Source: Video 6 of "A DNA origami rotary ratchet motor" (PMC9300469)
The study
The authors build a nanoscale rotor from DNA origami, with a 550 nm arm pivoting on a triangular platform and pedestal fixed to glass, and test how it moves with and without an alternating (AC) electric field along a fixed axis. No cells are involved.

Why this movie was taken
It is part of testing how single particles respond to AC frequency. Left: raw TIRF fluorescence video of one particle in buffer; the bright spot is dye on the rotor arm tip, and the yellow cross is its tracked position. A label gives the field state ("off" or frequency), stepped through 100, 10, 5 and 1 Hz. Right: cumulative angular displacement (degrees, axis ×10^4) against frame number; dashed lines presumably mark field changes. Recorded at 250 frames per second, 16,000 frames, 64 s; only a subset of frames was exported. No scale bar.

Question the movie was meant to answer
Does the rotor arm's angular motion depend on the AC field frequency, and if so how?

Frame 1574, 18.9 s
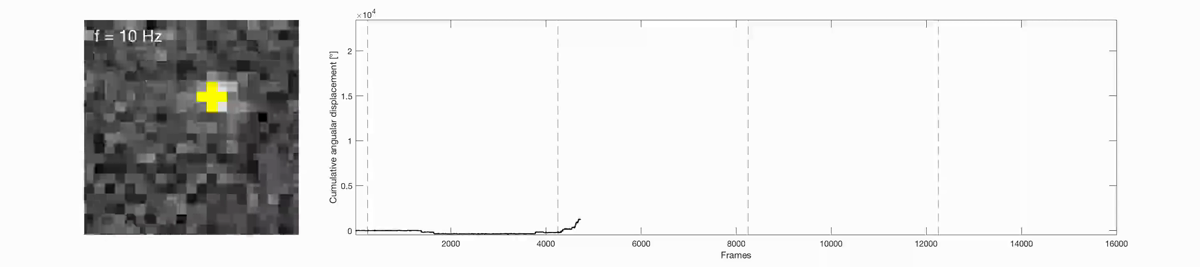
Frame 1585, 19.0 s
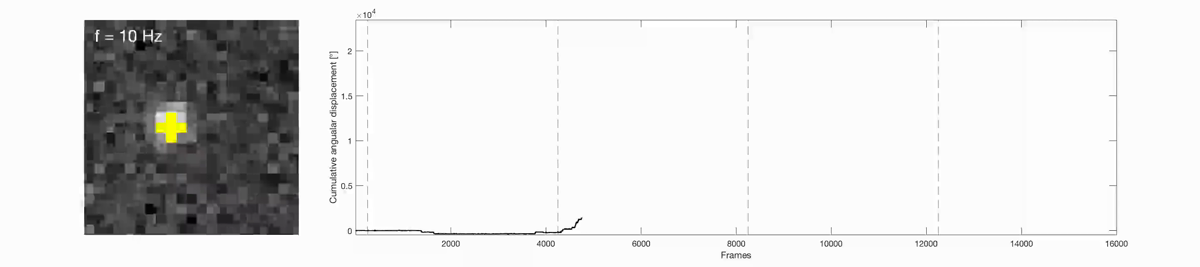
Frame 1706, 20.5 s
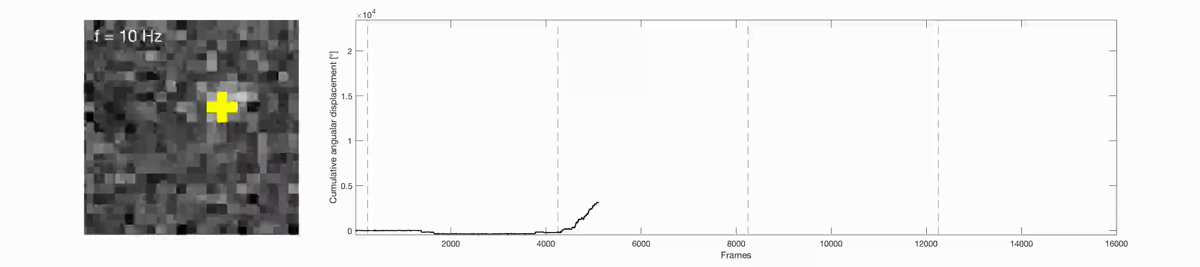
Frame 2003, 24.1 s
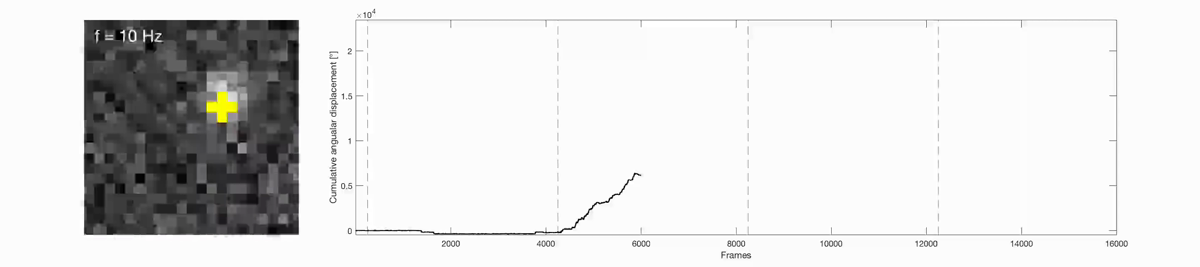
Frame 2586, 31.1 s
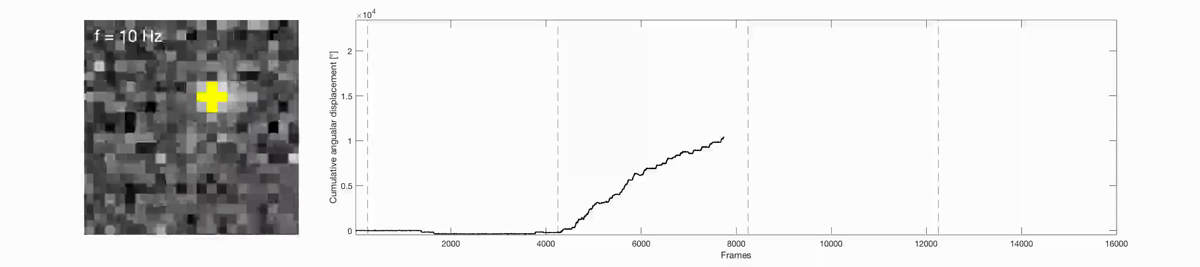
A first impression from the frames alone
Motor speed shifts between fast and slow epochs that do not line up with the frequency switches. Seen in the trace: the arm gains about 3 turns per second from roughly 18.4 to 24 s. After a small back-slip at the same 10 Hz, it drops to about 1.5 turns per second. This slower regime carries past the 5 Hz switch until about 40 s, interrupted by a burst near 32 to 33.6 s. The arm then recovers to about 2.2 turns per second at unchanged 5 Hz. The speed spread within a block is therefore at least as large as the difference between the 10 and 5 Hz averages, and late 5 Hz is faster per second than late 10 Hz. Inference: a slow internal variable of the device, such as a platform contact, arm seating, pedestal tilt or drift in the local field, may change barrier heights on a scale of seconds and act like a gear. If so, part of the ranking of 10 over 5 Hz reflects device state. Runs of chance failures remain possible.

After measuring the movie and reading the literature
DNA motor runs in fast and slow spells
A field-driven DNA rotary motor really does speed up and stall at unchanged drive, but tests on this recording do not settle whether that is the luck of a random ratchet or a slowly changing device.

What could not be tested comes first: neighbouring particles are outside the crop, no motor was held at 10 Hz for minutes, and the full-rate angles are not available. The cause of the spells is therefore untested, in one motor.

The spells are real in the plotted trace. The arm runs at 2.87 turns/s early and 1.50 later at 10 Hz, then 0.76, with a 3.2 s stall, and 2.34 at 5 Hz. In equal 8-s windows the speeds are 2.45, 1.71, 1.05 and 2.19, so spread within a frequency exceeds the difference between frequencies. The authors plot this trace in Fig. 3e.

At 5 Hz the slow spell can be seen without the plotted curve. The arm still swings with the field during the stall, but reaches the far side in 1 of 26 fixes, against 20 of 65 in the fast spell. The field is present and the arm is free; cycles are being lost. At 10 Hz the same measure shows no difference (12/50, 27/73).

Does losing cycles in clusters need a slow device state? The tests disagree. Shuffling the motor's own two-cycle blocks gives change-point p of 0.16 at 10 Hz and 0.09 at 5 Hz, but stall p=0.004 at 5 Hz. Coin-toss motors with back-steps or stickiness reproduce the stall (0.27, 0.18), a strict one gives 0.04. Speed-matched two-well Langevin ratchets give change-point p of 0.005 to 0.04 in both blocks, yet stall p of 0.03 to 0.41 at 5 Hz. Wins read from crosses shift from 4/15 to 12/17, p=0.04-0.09. Epochs were chosen by eye and many tests were run. I put chance at about even, device state at about a third.

Among three sister movies, Videos 1 and 5 look memoryless and Video 2 does not: within its field-locked part, the change point survives every null tried, and speed outside its stall falls from 2.48 to 1.24 turns/s. Against that, missed fixes rise there from 0/161 to 9/246, crosses alone give p=0.05, and its stall length is ordinary. Plotted angle and cross also agree poorly modulo a turn, a caution for every trace.

The 5 Hz optimum in the paper is per cycle over N=156, so one motor's spells do not overturn it; they make a single 16 s block a noisy estimate. A later paper reports idle cycles in such rotors. What remains new is only whether they cluster over seconds, supported in 1 of 4 motors with a tracking caveat.

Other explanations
1. Slow device state (the reader's gear), about 35% as a needed ingredient in Video 6. For: the list above; Video 2 restricted to its field-locked part (to 49 s) gives change-point p<=0.009 in 5 shuffled/coin-toss nulls and 0 of 200 in each of 2 Langevin sets; speed outside its stall falls 2.48 to 1.24 turns/s (p=0.001, boundary post hoc). Against: in Video 2 the stall itself is ordinary (p=0.07-0.72) and range gives p=0.04-0.35; Video 2 missed fixes rise from 0/161 to 9/246 (p=0.013) and the crosses alone give only p=0.05; Videos 1 and 5 (5 Hz) show no excess (Langevin change-point p=0.5-0.8). No contact, seating or tilt is seen; mean orbit radius is steady at 37-38 px.
2. Tracking or unwrapping error as contrast falls, about 10%. For: missed fixes as above; poor agreement of cross and trace modulo 360 (coherence about 0.2); at 1 Hz the trace wanders about 1 turn while crosses stay nearly all in one sector. Against: fewer far-side visits in the 5 Hz stall from crosses alone, and speed recovers later.
3. Field loss or drift, about 5%. Against: the swing stays field-locked through the Video 6 stall. But at 10 Hz locked amplitude varies 10-36 px, lower in the fast epoch, and Video 2's last seconds (after 49 s) lose the lock (10 then 5 px), so field loss is not excluded there.
4. Dropped frames. Steady 0.012-0.015 cycle/s phase drift at 5 Hz in Videos 1, 2 and 6 irrespective of speed: a clock mismatch, not the cause.
5. Misplaced switch labels: part of the 32-33.6 s burst only.

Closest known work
Nearest: PMC11066961 (opened by keyword passages), DNA rotor from Brownian to deterministic motion. Same kind of AC-driven ratchet; reports idle cycles with zero net angle (about 39% in one case), more idle cycles at 10 Hz, described by a stochastic model; notes the landscape might change under the field. What is left as new: whether idle cycles cluster over seconds in one motor; not seen in the passages read.
PMC9300469 (opened): the source. Same trace plotted and stochastic steps stated; no epoch or serial-correlation analysis found.
PMC10950783 (opened by keyword passages), DNA nanopore turbine: rotor-to-rotor speed spread put down to surface interactions and deformation; not epochs within a rotor in the passages read.
PMC4788491 (abstract only): rotary apparatus with random walks and dwells, no field.

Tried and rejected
First trace extraction lost the early blocks; replaced by a path-tracking fit.
Rebuilding an unwrapped angle from crosses failed: fixes 0.108 s apart, poor match to the trace.
Far-side occupancy does not discriminate at 10 Hz.
First Langevin scan did not reach the observed 10 Hz speed (0.04-0.10 against 0.21 turn/cycle), so its 10 Hz p-values are discarded; a wider scan matched it. No single parameter set was required to fit both frequencies.
My first Video 2 comparison included the last seconds where field lock is lost; repeated without them.
Video 10, the authors' memoryless simulation, shows a plateau and small back-slip at frequency factor 5 by eye; not digitised.

